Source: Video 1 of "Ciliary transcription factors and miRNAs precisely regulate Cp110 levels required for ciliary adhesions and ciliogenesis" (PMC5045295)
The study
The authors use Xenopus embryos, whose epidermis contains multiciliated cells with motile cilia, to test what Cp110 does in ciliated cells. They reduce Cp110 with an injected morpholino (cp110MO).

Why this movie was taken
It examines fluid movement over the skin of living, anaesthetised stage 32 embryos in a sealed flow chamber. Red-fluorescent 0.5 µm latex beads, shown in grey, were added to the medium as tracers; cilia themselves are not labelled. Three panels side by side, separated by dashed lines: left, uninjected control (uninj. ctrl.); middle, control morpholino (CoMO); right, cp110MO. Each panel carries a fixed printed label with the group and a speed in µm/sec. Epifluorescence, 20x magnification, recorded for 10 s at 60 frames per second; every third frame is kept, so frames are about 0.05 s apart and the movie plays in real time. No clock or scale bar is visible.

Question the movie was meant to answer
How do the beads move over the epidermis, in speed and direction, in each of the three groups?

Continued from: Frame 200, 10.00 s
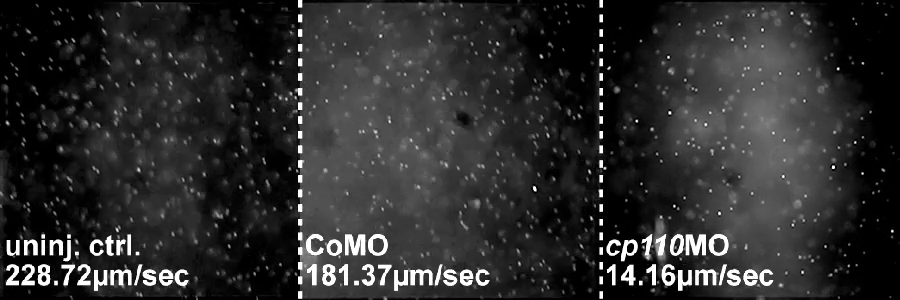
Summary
The tadpole epidermis works as a ciliary pump: scattered multiciliated cells beat aligned cilia, and their strokes merge into one current, which the beads report. From 0.60 s the uninjected and CoMO skins both drove directed streams, with neighbouring beads keeping formation. Fluid at this scale has almost no inertia, so a stream lasting to 10.00 s needs continual driving. Over the middle of the uninjected skin, mean bead speed stayed within about 3% throughout, although frames 0.05 s apart could hide single strokes. Successive uninjected beads repeated the same gently bending path (6.83 s) and slowed toward the dim flank (0.85 and 8.84 s). The CoMO current was generally slower and uneven, with a sluggish margin (8.69–9.65 s) and at least one particle matching uninjected pace (10.00 s). Over the cp110MO skin, no stream crossed the field, but the fluid was not still. Beads crept along persistent, curved local streams that ran in different, even opposite, directions and gathered at some sites (clear from 2.06 s onward). Embryo movement or uniform chamber drift could not make that pattern. Propulsion after Cp110 knockdown was therefore weak and uncoordinated, not absent.

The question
Over uninjected and CoMO skin, beads streamed along a shared oblique heading, from upper left to lower right of each panel. The printed speeds are 229 and 181 µm/sec, and CoMO beads on average covered about four-fifths of the uninjected distance per step, matching that ratio. Over cp110MO skin, beads moved at about one-fiftieth of the uninjected pace, or roughly 4 µm/sec if the printed control speeds set the scale, which is less than the printed 14. Neighbours within about 20 µm tended to share a heading, but beads 50 µm or more apart did not, so there was no single direction. The movie answers clearly for the embryos shown: 0.60–0.70 s shows the contrast in speed, and 2.06–5.73 s shows the local streams. It answers only partly beyond that: there is one embryo per panel, no scale bar, and no stated body axis to make direction anatomical. It does not show why flow fails.

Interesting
1. The cp110MO skin keeps slow local streams that converge on at least two sites about 60 µm apart (3.57 s). The pattern lasts the whole recording, and I am confident of it. The spacing fits the 40–80 µm reported between multiciliated cells (PMC7616087), and in the authors' companion movies of labelled axonemes the cp110MO cells carry sparse cilia, some still moving, without a common direction. So single cells may each stir fluid their own way; that link is a guess. Imaging beads and labelled cilia in the same embryo would test it, with paralysed cilia as a control for chamber flow and Cp110 rescue to test specificity.

2. The CoMO current varies across one skin, from well under half of typical uninjected pace at one margin to nearly equal farther across (8.94–10.00 s). The uninjected current varies too, slowing by about a third toward its flank. A mean speed may therefore mix regions or depths. I am confident of the gradients in these two embryos, but not of their cause. Flow maps at several depths and in many embryos would test it.

3. The uninjected current bends in a repeatable pattern (6.83 s). I am confident of the pattern, but not whether body contour, stroke orientation or multiciliated-cell density sets it. Tracking beads in three dimensions, then labelling cilia and basal-body polarity in the same embryo, would tell.

